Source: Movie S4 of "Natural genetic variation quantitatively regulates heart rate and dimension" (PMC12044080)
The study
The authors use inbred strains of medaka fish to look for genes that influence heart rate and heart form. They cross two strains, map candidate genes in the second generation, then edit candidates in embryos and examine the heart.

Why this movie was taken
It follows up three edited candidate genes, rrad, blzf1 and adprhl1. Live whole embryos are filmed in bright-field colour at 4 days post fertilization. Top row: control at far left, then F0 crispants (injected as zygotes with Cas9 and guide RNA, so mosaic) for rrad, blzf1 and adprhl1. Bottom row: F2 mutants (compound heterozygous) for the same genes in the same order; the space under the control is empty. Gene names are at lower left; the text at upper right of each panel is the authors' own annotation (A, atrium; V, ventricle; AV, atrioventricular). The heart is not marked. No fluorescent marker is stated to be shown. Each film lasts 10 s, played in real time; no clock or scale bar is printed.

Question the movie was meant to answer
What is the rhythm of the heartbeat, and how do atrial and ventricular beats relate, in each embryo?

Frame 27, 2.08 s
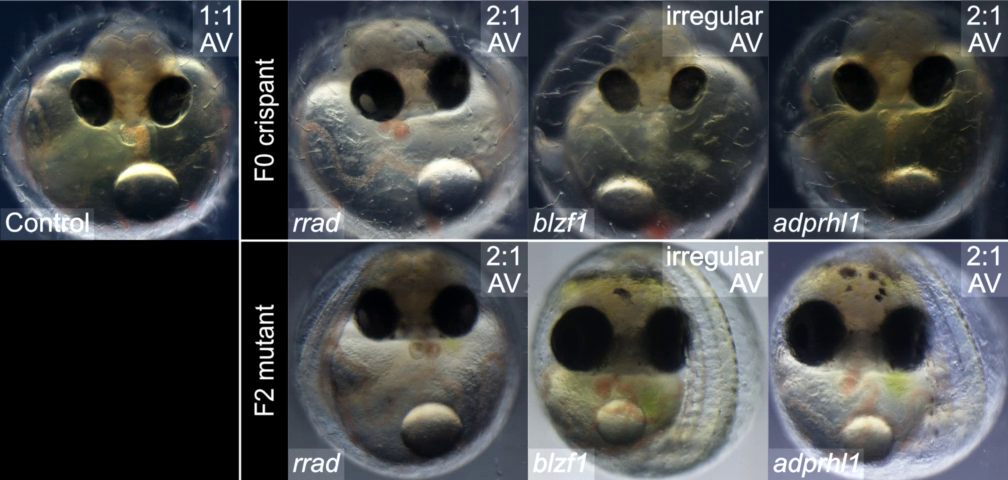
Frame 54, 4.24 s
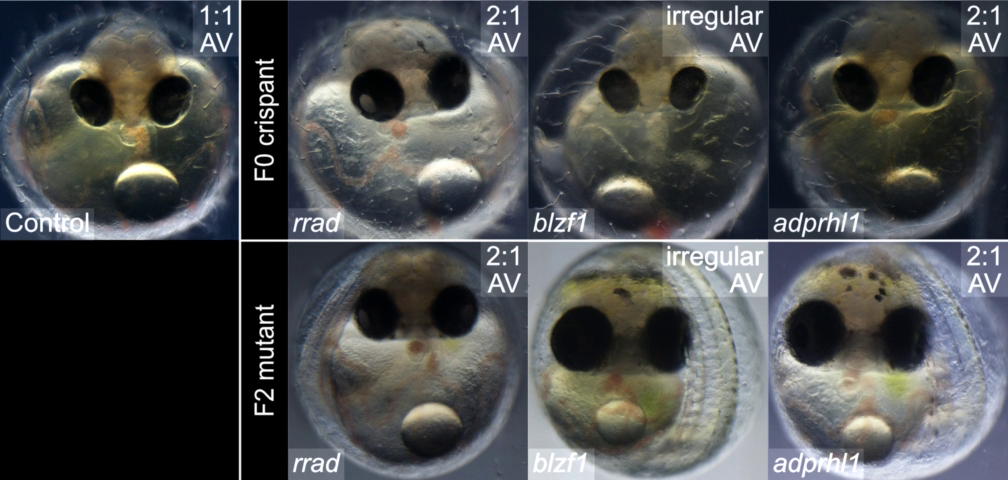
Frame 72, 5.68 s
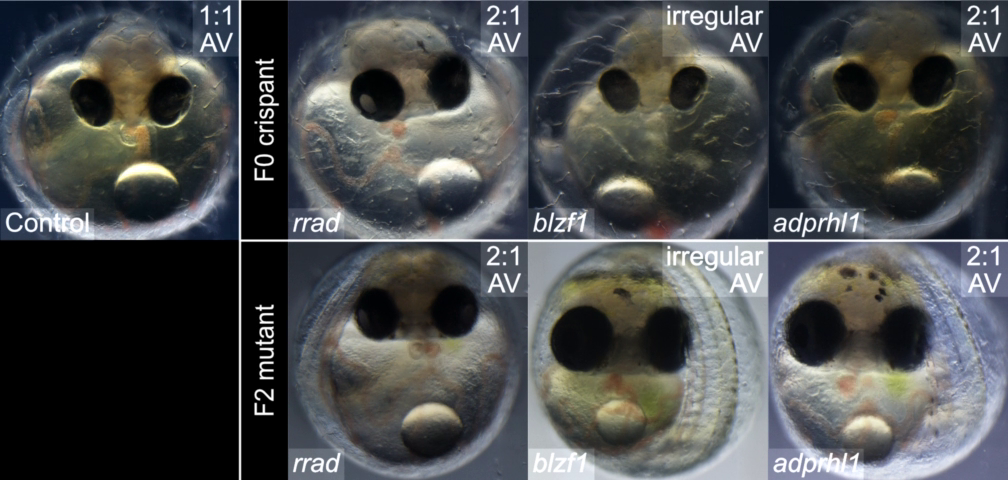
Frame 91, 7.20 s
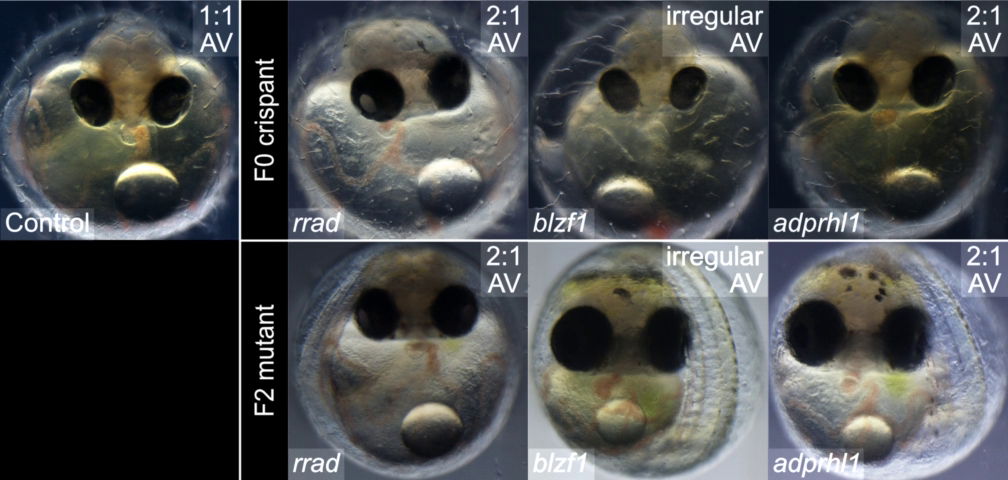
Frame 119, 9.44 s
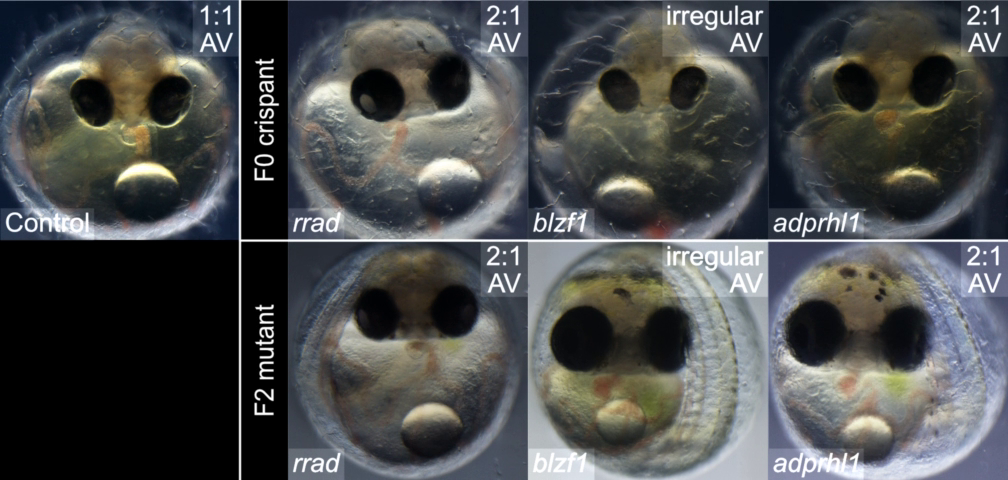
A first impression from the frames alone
Missed ventricular beats take two mechanical forms: an empty ventricle that will not fill, or a full ventricle that does not eject. Seen: in the rrad crispant, rrad F2 and adprhl1 F2 hearts, the unanswered atrial beat meets a ventricle that has just emptied and stays small (rrad crispant about 1.44-1.60 s, adprhl1 F2 about 1.52 and 5.20 s). In the blzf1 F2 heart the ventricle is already full and stays distended through the missed beat (about 1.84-2.4, 3.2-3.7 and 8.9-9.4 s). Inference: the first form fits a ventricle still contracted or refractory. The second fits a relaxed ventricle that the impulse did not reach or did not excite. The shared AV label may therefore hide two mechanisms. Blood contrast does not measure voltage.

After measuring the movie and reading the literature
Missed heartbeats leave ventricles part-filled or fully filled
When the ventricle skips a beat in these edited fish embryos it either takes in about a third of its usual blood or fills well and simply does not pump, but one heart shows both in turn and the two forms do not follow the gene or the printed rhythm label.

What cannot be settled comes first: no voltage or calcium was recorded, so the film shows how a ventricle fills on a missed beat, not where the impulse failed. There is one embryo per condition.

A fish ventricle of this age is filled mainly by the atrial kick. If the kick goes unanswered, the blood taken in shows whether the ventricle could relax. I measured blood redness in both chambers in every frame.

The contrast is real. In rrad F0, rrad F2 and adprhl1 F2 hearts, 25 of 25 unanswered kicks fill the ventricle to only 0.20-0.46 of its range; 25 of 25 answered ones reach 0.70-1.00. In blzf1 F2, 3 of 3 unanswered kicks fill it to 0.63-0.67, as ordinary answered kicks do (0.58-0.72), and the blood is held until the next kick. Ratios do not overlap over 27 window choices; thresholded area gives the same order more weakly.

The description needed correcting: the blzf1 ventricle is nearly empty when the failed kick arrives, as in control, and the failed kick fills it. The 2:1 ventricles do accept and keep some blood.

The grouping by gene or rhythm fails. The adprhl1 crispant shows both forms: the first kick after ejection is low in 6 of 6 cycles, the second fills well but is unanswered in 4 of 6, making mixed 3:1 and 2:1 rather than the printed 2:1. An irf1 crispant in Movie S3 has steady 2:1 block with the held form in 7 of 7 beats; I found no mention of that block in the paper. Seven other embryos beat 1:1, including another rrad crispant.

I infer delayed relaxation in the low-fill hearts and a relaxed but unresponsive ventricle in the others. Timing gives mixed support. adprhl1 F2 fails at recovery times where blzf1 F2 usually conducts (9 of 9 at or above its median). But rrad F0 recovery does not differ significantly from control (p = 0.15), rrad F2 exceeds the control median in only 1 of 8, ventricular emptying is barely prolonged, and in adprhl1 F0 answered and unanswered second kicks overlap in timing. Smaller atrial output explains part of the low fill.

The paper plots kymographs of these hearts but marks only beats (Fig. 5D); authors favour slow conduction for rrad. Refractory versus true 2:1 block is a known clinical distinction. The popdc1 zebrafish study is the nearest other opened paper and does not treat filling. New here is a filling readout, modest in scale, that needs siblings and optical mapping.

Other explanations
1. One mechanism, AV-canal or impulse failure in all, with filling set by where in the cycle the kick falls (about 35%). For: adprhl1 F0 passes through both states; irf1 has 2:1 block with a relaxed ventricle; recovery overlaps control in rrad. Against: at overlapping recovery times control, irf1 and blzf1 fill well while rrad and adprhl1 F2 do not, so the low-fill ventricles at least relax or fill differently. Test: optical mapping, not possible here.

2. Less atrial blood on the blocked beat (about 15% as main cause, contributes). For: atrial emptying falls (rrad F0 0.58 vs 0.87; rrad F2 0.62 vs 0.78; adprhl1 F2 0.72 vs 0.84). Against: median gain per unit emptied also falls (0.50 vs 0.68; 0.37 vs 0.72; 0.30 vs 0.73), while blzf1 F2 keeps it (0.63 vs 0.68).

3. Stiff or poorly built ventricle rather than delayed recovery (about 15%). For: paper reports small ventricles and disturbed adprhl1 sarcomeres; Xenopus adprhl1 knockdown gives inert ventricles with intact conduction (PMC4990356). Against: the same ventricles take about 0.6 more on the next kick.

4. Excited but mechanically silent beat: untested, cannot be excluded for any heart.

5. Imaging artefact (under 5%): no pauses in frame differences; ratios survive window shifts. Redness in a 2-D view is only a proxy for volume.

Estimates overlap and do not sum to 100.

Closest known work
Nearest opened: PMC12044080 (source): same hearts and block ratios. Left as new: filling at the blocked beat, both forms in one adprhl1 heart with 3:1 cycles, and held-type 2:1 block in the irf1 clip.
PMC10969970 (opened): popdc1 zebrafish; 2:1 block in isolated adult hearts, longer AP and AV delay by optical mapping. Same kind of block; other gene, no filling.
PMC4161048 (opened): zebrafish voltage/calcium mapping; quinidine gives 1:3 AV block. The method needed here.
PMC7642210 (opened): RRAD-null human cardiomyocytes, slower caffeine-calcium decay, arrhythmia-like events; action potentials not recorded. Indirect support only.
PMC4990356 (opened): adprhl1 knockdown, Xenopus; inert ventricles, no conduction block in 22 hearts. Differs.
PMC2811208 (abstract only): human long QT, pseudo 2:1 (refractory ventricle) versus true 2:1 block. Same conceptual split.
PMC3925185 (abstract only): breakdance zebrafish arrhythmia; no filling comparison in abstract.
Ten searches found no paper sorting missed fish-embryo beats by filling; the search covers titles and abstracts only.

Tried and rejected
Genotype or 2:1-versus-irregular as the divider: rejected by adprhl1 F0 (both forms) and irf1 (2:1 but held). Recovery significantly beyond control in rrad F0: not shown, p = 0.15. My earlier statement that rrad recovery exceeds control is narrowed accordingly. blzf1 F0: blood contrast too weak, PCA ambiguous. Inflow redness as a test of backflow: inconsistent. Wenckebach-like delay growth in blzf1 F2: no clear growth at 80 ms sampling. Conducted-beat A-to-V half-times are not longer than control (0.289 s): rrad F0 0.302, rrad F2 0.247, adprhl1 F2 0.194 s; mechanical and after long recovery, so no verdict on the authors' slow conduction. First automatic pass on adprhl1 F0 missed an atrial beat and was replaced. irf1 atrial trace is weak; its beats were scored from ventricular rises.

